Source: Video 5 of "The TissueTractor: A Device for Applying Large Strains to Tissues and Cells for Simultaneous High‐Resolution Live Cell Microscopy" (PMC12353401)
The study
The authors build a motorised stretcher that fits on an inverted microscope, and use it to pull on living tissues and cultured cells while imaging them.

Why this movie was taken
It tests the device on living tissue. A stage 13 Xenopus laevis animal cap (ectoderm) explant, attached to a fibronectin-coated elastic PDMS sheet, is stretched along one axis, roughly the image x-axis. Membrane-mNeonGreen (bright in the greyscale image) marks cell membranes; apical cell surfaces face the objective. Spinning disk confocal, 25x water-immersion objective. The 0 min frame is the relaxed state; the sheet's grips are then moved 375 µm further apart at each of 8 steps, with a pause for imaging, one image every 2 min over 16 min. The last usable frame here is labelled 14 min. Single panel. Scale bar 20 µm.

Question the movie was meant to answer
How do the tissue and its individual cells change in shape as stretch is applied in steps, and how does this compare from cell to cell?

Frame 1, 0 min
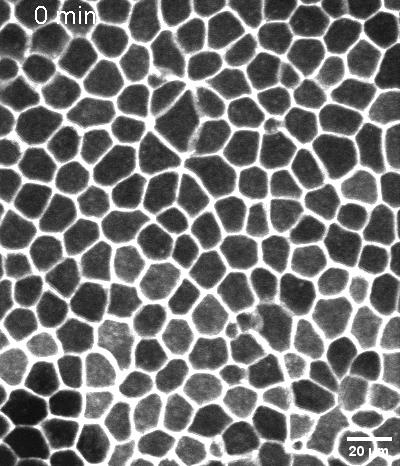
The animal cap ectoderm is an embryonic epithelium whose superficial cells, seen here from their apical faces, are joined into a continuous sheet by adherens and tight junctions. In Xenopus ectoderm generally, actomyosin beneath the apical cortex and along the junctions keeps the sheet under tension, while deeper cells, out of view here, grip the fibronectin. Pulling on the PDMS should therefore pass strain through the matrix and deep cells to the apical sheet. The experiment asks whether each cell deforms as the tissue does, or whether size, shape, cortical stiffness and neighbours make some yield more than others.

At 0 min the tissue is relaxed: membrane-mNeonGreen outlines an unbroken mosaic of mostly five- to seven-sided cells, roughly 15–20 µm across, with no obvious shared axis of elongation. The sheet is already uneven, though. A large diamond-shaped cell lies among smaller ones whose contacts converge at its corners, some junctions are straight and others bowed, suggesting unequal local tension or pressure, and a few cells expose tiny apices. Those could be deep cells intercalating, or cells constricting or leaving; one frame cannot tell. Paler apical faces probably reflect differing label levels or the height of the membrane relative to focus.

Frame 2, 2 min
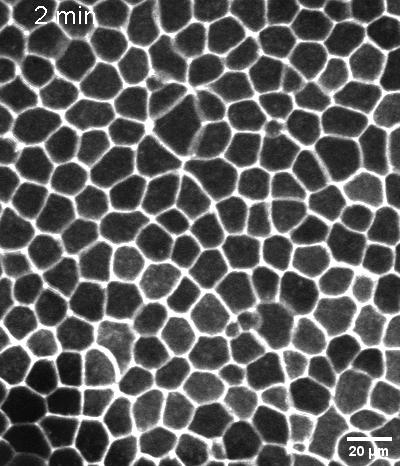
The first stretch step barely reaches the apical sheet, and the ectoderm takes it up as a small change in cell shape. On average cells move apart along the pulling axis by only about 1.5%, while rows across it draw closer by about the same, so apical area does not change. The strain is not quite uniform: the upper tissue lengthens by about 2%, the lower tissue by 1% or less, perhaps because slack is taken up unevenly. The coupling between lengthening and narrowing is expected of a cohesive sheet: tension along one axis narrows it along the other, with the elastic substrate's own lateral contraction probably contributing.

Cells keep the neighbours I can follow, and no junction opens. Adhesion is therefore holding, and the strain is carried by deforming cells and junctions rather than by cell rearrangement. The large diamond-shaped cell broadens slightly, whereas the tiny apices beside larger cells barely change, but at this strain the differences are too small to rank cells by stiffness. Some membranes look thinner or more sloping, which could reflect junction tilt or a slight focus shift, so it is not evidence of membrane thinning.

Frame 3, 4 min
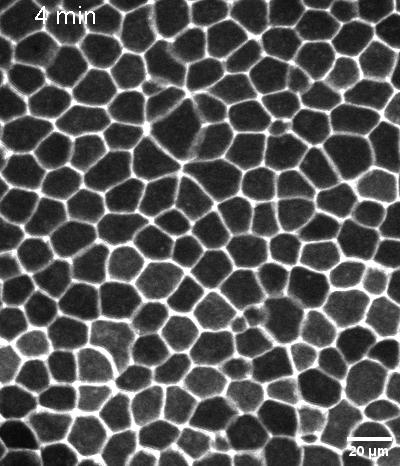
The ectoderm now takes up a much larger strain than in the first step: cells on opposite sides of the field move apart by roughly 7% along the pull, while rows across it draw together by only 2–3%. Equal grip movements thus gave unequal tissue strain, perhaps because the first mostly took up slack in the sheet or mount. Since lengthening exceeds narrowing, apical area grows by about 4%. At nearly constant volume the cells probably flatten, drawing apical membrane from microvilli or folds, though depth is not visible.

Cells deform broadly with the tissue. Large cells, including the diamond-shaped one and the one beside the paired tiny apices, widen by about the tissue average or slightly less. Some tiny apices, barely changed before, now broaden too, and one near the large diamond-shaped cell also flattens, so they are not rigid inclusions. I see no gap or neighbour exchange, so junctions still hold and strain comes from shape change.

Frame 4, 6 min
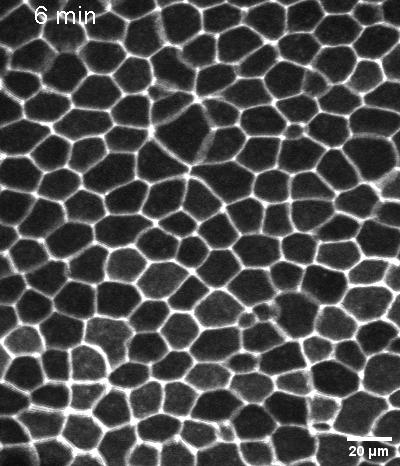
The third step stretches the ectoderm somewhat more than the second: cells across the field separate by roughly another 8–9% along the pull. Rows close by about 3–4% on the other axis, so apical area gains about 5%. Narrowing is still only some 40% of lengthening, as in the previous step, so the sheet continues to split the load between enlarging and reshaping its apices in the same proportion. That mix is set by both the cells and the PDMS's own lateral contraction.

The step is shared broadly. The large diamond-shaped cell widens by about as much as the tissue and loses about the usual height. The large cell beside the paired tiny apices widens by the tissue average or more, but its sloping borders make its edges uncertain. Tiny apices vary: one of the pair widens at least as much as the tissue, while others gain little. Large apices are therefore not clearly softer, nor small ones clearly stiffer. The strongly curved junction in the lower tissue stays curved, so unequal tension or pressure across it probably persists. Followed neighbours remain joined, without gaps.

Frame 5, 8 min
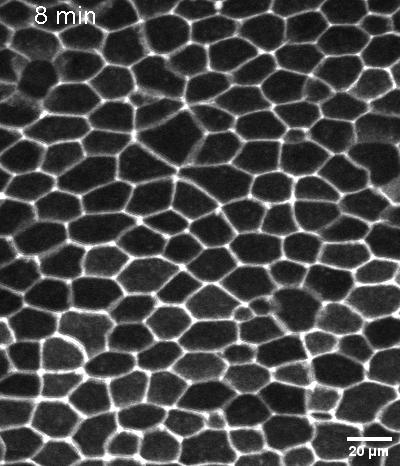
The ectoderm absorbs its largest strain so far: cells across the field separate by roughly 12% along the pull and rows close by about 5–6%. Apical area therefore grows by around 6%, again implying flattening cells or unfolding apical membrane. The same grip step gives more tissue strain than before, perhaps because the sheet, mount or tissue has yielded locally.

Nearly all cells now share an elongated bias, including some tiny apices. The large diamond-shaped cell and the cell inside the strongly curved junction widen about as much as their surroundings, and that junction stays bowed; the large cell beside the paired tiny apices widens less.

Two large cells depart from the pull. One near the upper left edge, within a pale halo of sloping membrane, rounds up: it shortens by almost 10% along the pull and grows taller while its neighbours flatten. Another at the right edge also grows taller and acquires a sharp notch in one side. Rounding and a notch could mark entry into division and an early cleavage furrow, or a local failure of the cortex; one plane cannot yet tell. Followed cells keep their neighbours and the sheet shows no gaps.

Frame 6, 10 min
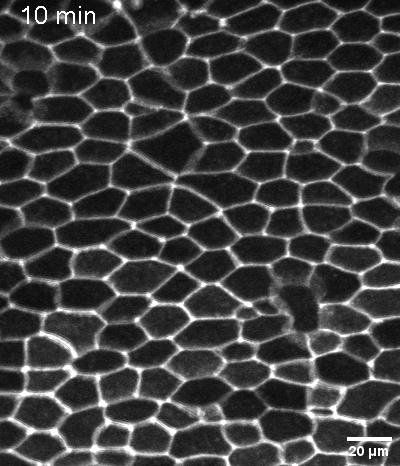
The ectoderm lengthens again, but less than in the last step: cells across the field separate by roughly 7% along the pull while rows close by about 5%. Apical area therefore gains only 1–2%, so this step mostly reshapes apices rather than enlarging them. The large diamond-shaped cell and the cell inside the bowed junction widen and shorten much as the tissue does, and the arc persists.

Two large cells partition within this interval. The rounded cell near the upper left edge is now two dark profiles stacked across the pull, and the notched cell at the right edge is split by a membrane boundary into two. Rounding or notching followed by partition makes cytokinesis the likeliest process: an actomyosin furrow pulling in the cortex while neighbouring junctions follow. The right-edge cell is partly out of view, and without a DNA label this stays an inference.

The large cell beside the paired tiny apices now becomes kidney-shaped, bordered by blurred, pale membrane. It narrows by about 12% along the pull and grows by some 20% across it, directly against the imposed strain, so it is probably changing shape actively, perhaps lengthening and furrowing for division too. A sinking apex or local cortical failure remains possible. Elsewhere junctions stay continuous and followed neighbours remain joined.

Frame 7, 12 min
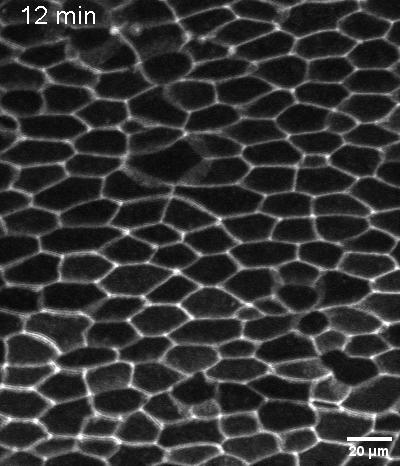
The sixth step puts roughly 9% more length into the ectoderm along the pull, and rows close by an almost equal 8–9%. Apical area therefore no longer grows: cells now take up strain purely by trading width for length, perhaps because spare apical membrane is running out or because the PDMS contracts laterally.

Most cells elongate together with neighbours intact, and the bowed junction persists. Several cells depart from that pattern. The kidney-shaped profile is replaced by two separate rounded cells with a membrane boundary between them, probably the end of cytokinesis, since an indentation came first and two other large cells have already partitioned this way. A large cell below and to its right now has a waisted outline, consistent with a furrow passing through it, though cortical damage could look similar. The diamond-shaped cell gains broad, pale margins and its dark profile loses about twice the tissue's height, suggesting sloping side membranes as it rounds within its junctions.

In the lower tissue one dark cell shortens from about 30 to 22 µm along the pull and sends a short peak between its upper neighbours, while nearby cells stretch more than average. It may be contracting or reshaping actively; no new boundary is visible. I see no clear opening between cells, although one plane cannot exclude local junction damage.

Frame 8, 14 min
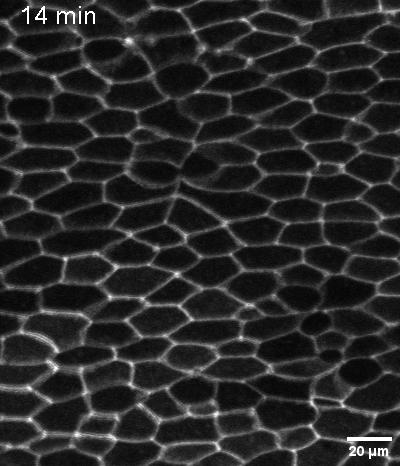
The strain is smaller and less uniform in this step. The upper tissue lengthens by about 4–5% and the lower tissue by only 1–2%, while rows close by roughly 4%. Apical area therefore falls by about 1%, so cells again trade width for length. Slip, yielding or uneven attachment could explain the gradient.

Two large cells partition within this interval. A narrow membrane boundary, drawn in from both sides, now crosses the diamond-shaped cell, leaving two rounded profiles side by side along the pull. The waisted cell also becomes two rounded profiles of very unequal apical size. After similar sequences in three other large cells, cytokinesis by an actomyosin furrow is the likeliest explanation. Some rounding precedes it here, although strong mitotic rounding was not seen in stretched animal caps in earlier work (PMC6381790). The waisted and widened shapes just beforehand are thus better read as division than as cortical damage. Without a DNA label or depth, neighbours folding over cannot be excluded.

The boundaries differ in orientation: the diamond's daughters lie along the pull, while the kidney-shaped cell's lie across it. Without an unstretched control the movie cannot show that stretch triggered division. The shortened cell in the lower tissue stays short but loses its peak. Elsewhere junctions remain continuous.

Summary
The animal cap ectoderm works as a coupled sheet: pulling on the PDMS presumably loads the tissue through its fibronectin-bound deep cells, while cell junctions share the strain among apical surfaces. At 0 min the superficial cells form an unbroken mosaic with little common elongation. The first step barely deforms them; larger strains follow from 4 min, peaking at 8 min. By 14 min the tissue is about 58% longer along the pull (more in the upper than the lower part) and about 27% narrower across it, so apical area has grown about 15%. Essentially all of that growth comes by 8–10 min, through flattening or membrane unfolding; afterwards cells only trade width for length. Of 179 contacts followed between 79 cells, 176 survive; two of the three losses involve a dividing cell and the third was a short contact. No clear opening appears, so shape change carries the strain. From 8 to 14 min, five large cells round, notch or waist and then partition, probably by cytokinesis, each adding a local boundary to the stretched sheet.

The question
The movie answers most of it. Comparing 0, 4, 8 and 14 min, cells elongate progressively along the pull and narrow across it: median aspect ratio rises from about 1.3 to 2.1, and the share of cells aligned within 30° of the pull from about a third to nearly all. Equal grip steps nevertheless give unequal strain. From cell to cell the response is fairly even. Followed cells widen 1.54-fold (median), most between 1.36 and 1.68, and initial apical size does not predict how much; small cells stretch as much as large ones. A large wedge-shaped cell beside the diamond-shaped cell, at about 1.7-fold, lies at the upper end. The clearest departures are dividing cells, and one lower cell that shortens by a quarter at 12 min. One plane hides cell height and junction tilt, and without relaxation or an unstretched control, elastic, viscous and active contributions cannot be separated.

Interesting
First, five cells probably divide between 8 and 14 min and I see none before, among roughly 175 in view. All five began larger than the median apex, by about 20–80%. In stretched Xenopus caps elsewhere, mitotic entry roughly doubled and dividing cells were about a quarter larger than average (PMC6381790). These cells may nonetheless have entered mitosis before or early in the pull, and five is few. I am fairly confident of division, not of its cause. Z-stacks with histone and myosin markers, beside unstretched explants, would test both; many divisions are needed to judge orientation, which varies here.

Second, apical expansion stops while elongation continues. Cells might exhaust folded membrane, or the PDMS's lateral contraction might dominate. The trend is clear, the cause is not. Tracking beads in the sheet, measuring cell height and imaging microvilli would separate these.

Third, one strongly bowed junction persists throughout, while the cell inside it lengthens and narrows about as much as the tissue. Persistent curvature suggests unequal pressure or junctional tension that stretch does not erase. The arc is clear, its mechanism speculative. Laser ablation, myosin imaging and mild contractility inhibition could test it.

